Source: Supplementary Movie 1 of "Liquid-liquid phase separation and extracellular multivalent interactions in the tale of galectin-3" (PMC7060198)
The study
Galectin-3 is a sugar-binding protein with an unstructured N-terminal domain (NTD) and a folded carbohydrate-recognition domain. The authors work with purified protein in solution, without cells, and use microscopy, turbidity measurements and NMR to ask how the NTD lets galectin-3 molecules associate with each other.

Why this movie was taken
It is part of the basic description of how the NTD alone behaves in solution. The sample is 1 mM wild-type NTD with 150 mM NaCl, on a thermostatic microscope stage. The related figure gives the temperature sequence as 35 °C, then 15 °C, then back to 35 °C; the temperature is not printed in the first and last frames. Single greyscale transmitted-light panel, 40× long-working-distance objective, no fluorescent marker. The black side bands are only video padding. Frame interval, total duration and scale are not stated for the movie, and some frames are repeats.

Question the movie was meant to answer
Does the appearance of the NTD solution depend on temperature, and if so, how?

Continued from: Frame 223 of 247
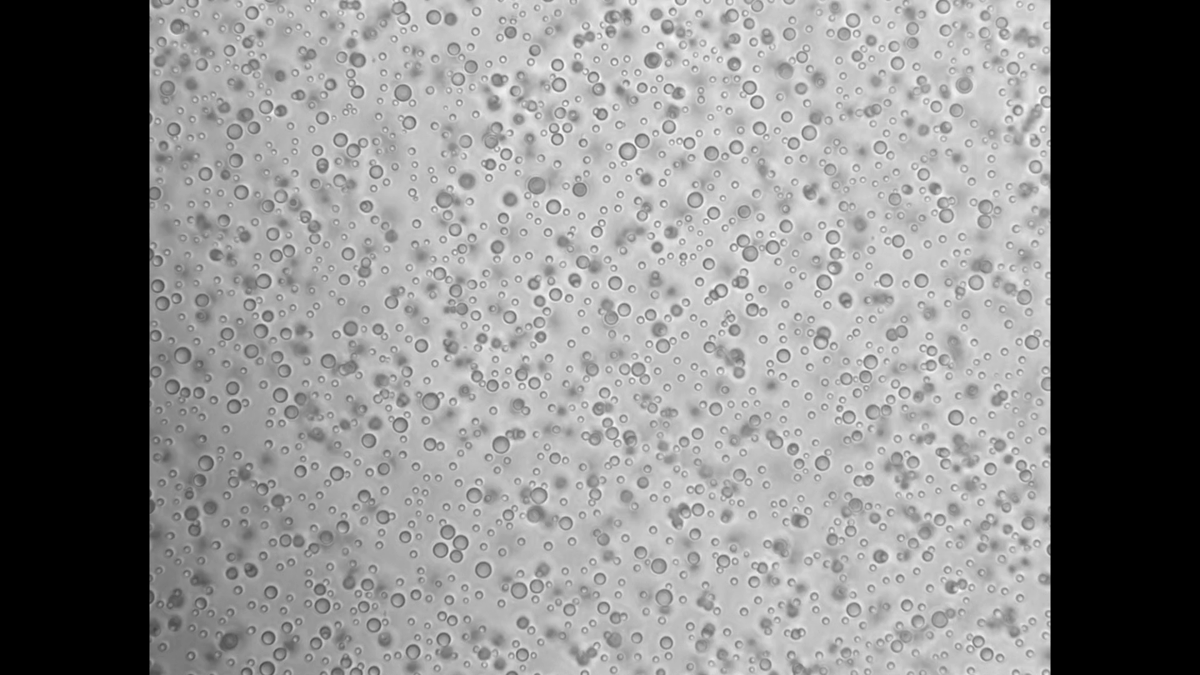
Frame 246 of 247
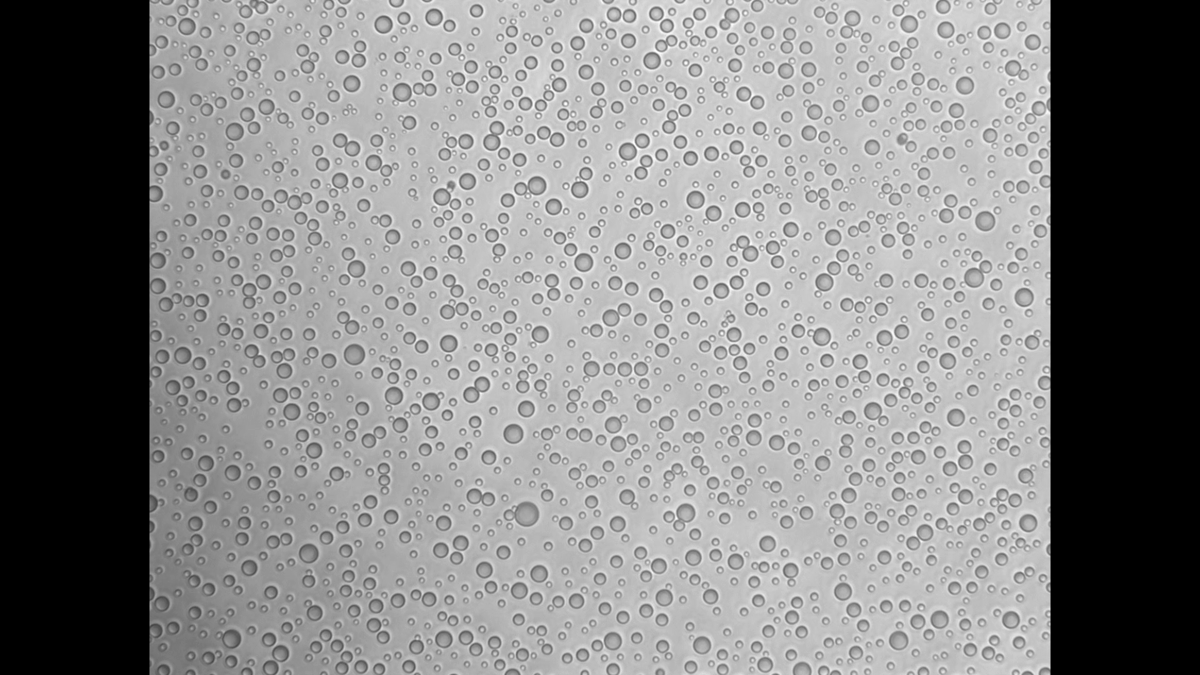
The suspended dense NTD phase has now almost all settled, so the system returns to something close to its starting state: a layer of round droplets of mixed size in a clear, dilute medium. The blurred patches sharpen into droplets, first in large numbers and then as stragglers, until only a few remain, so the supply from solution is nearly exhausted.

Fusion is now clear. Three touching pairs, sharp enough to measure, are each replaced at the next exposure by one round droplet whose radius is within 3% of that expected if their volumes add. One of these makes the widest droplet among its neighbours. No neck is caught, so merging and rounding are quicker than one exposure, as expected of a fluid dense phase.

The surface holds droplets unequally. The small ones that formed there mostly stay fixed at their sites, while some of the later, wider arrivals still wander a little at the end. Many touching droplets stay separate, and small ones persist beside large ones, so coarsening on the surface is slow.

If the temperature sequence holds, dissolution in the cold and recovery on rewarming show that warmth reversibly favours NTD association, probably with a hydrophobic contribution.

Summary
The galectin-3 NTD is a disordered chain that makes many weak, reversible contacts. When these are strong enough, the solution splits into protein-dense droplets and a dilute phase. Times are frame numbers, because the frame interval is unknown. Each exposure is shown for about three frames before frame 143 and about one and a half after it, and the chamber jumps there, so the movie is probably two recordings and rates in its halves should not be compared by frame count.

In frames 1–16, presumably at 35 °C, round droplets of mixed size coexist stably with the dilute phase. Dissolution is suspected by frame 42, although focus drift exaggerates it, and is convincing by frame 71. Small droplets go first and large ones last, as chains escape into an undersaturated solution. By about frame 135, presumably at 15 °C, the NTD is essentially one dissolved phase, and it stays so through frame 174.

Between frames 174 and 200, presumably on rewarming, droplets nucleate across the whole field and grow. About 90% of the original droplets have a new one at the same place on the chamber surface, against about 5% by chance. In frames 202–246, suspended droplets reach the surface, probably by settling, and some fuse. The final layer resembles the first: small droplets largely occupy the old sites, and many of the wider arrivals lie between them.

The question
Yes, the NTD solution's appearance almost certainly depends on temperature: it is full of droplets when warm, clear when cold, and full of droplets again on rewarming. Frames 1, 141 and 246 show the three states; frames 42–135 show dissolution, and frames 174–200 the return.

The movie clearly shows a reversible transition, which argues against irreversible aggregates. It answers the direction of the temperature effect only partly by itself, because that relies on the stated 35–15–35 °C sequence. With that sequence, warmth favours association, consistent with a hydrophobic contribution; other work on galectin-3 points to contacts between aromatic residues of the disordered chains [PMC11538691]. The movie gives no transition temperature, does not identify the contacts, and includes no buffer-only control.

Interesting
1. Droplets return to their old sites but not to their old sizes. The surface therefore remembers where droplets stood, and a very faint trace remains at those sites in the cold. I am confident of the match, but not of its cause: NTD left behind could seed new droplets, or defects in the glass could have held both sets. Passivated glass, labelled NTD and a fresh sample in the same chamber would tell these apart. Dissolution runs in size order, while return is almost simultaneous; logged, matched ramps would test for hysteresis.

2. Arriving droplets fuse as liquids, yet many touching droplets on the surface stay separate. In four pairs the merged radius is within 3% of that expected if volumes add, so I am confident of fusion even though no neck was caught. Surface pinning or charge could keep other pairs apart. Faster imaging on passivated and untreated glass, optical-trap fusion and FRAP with labelled NTD would help.

3. Irregular specks survive the cold state. They could be insoluble NTD or simply debris, and I cannot tell which. Filtered samples, buffer-only controls, labelled protein and repeated cycles would show whether they contain protein and accumulate.

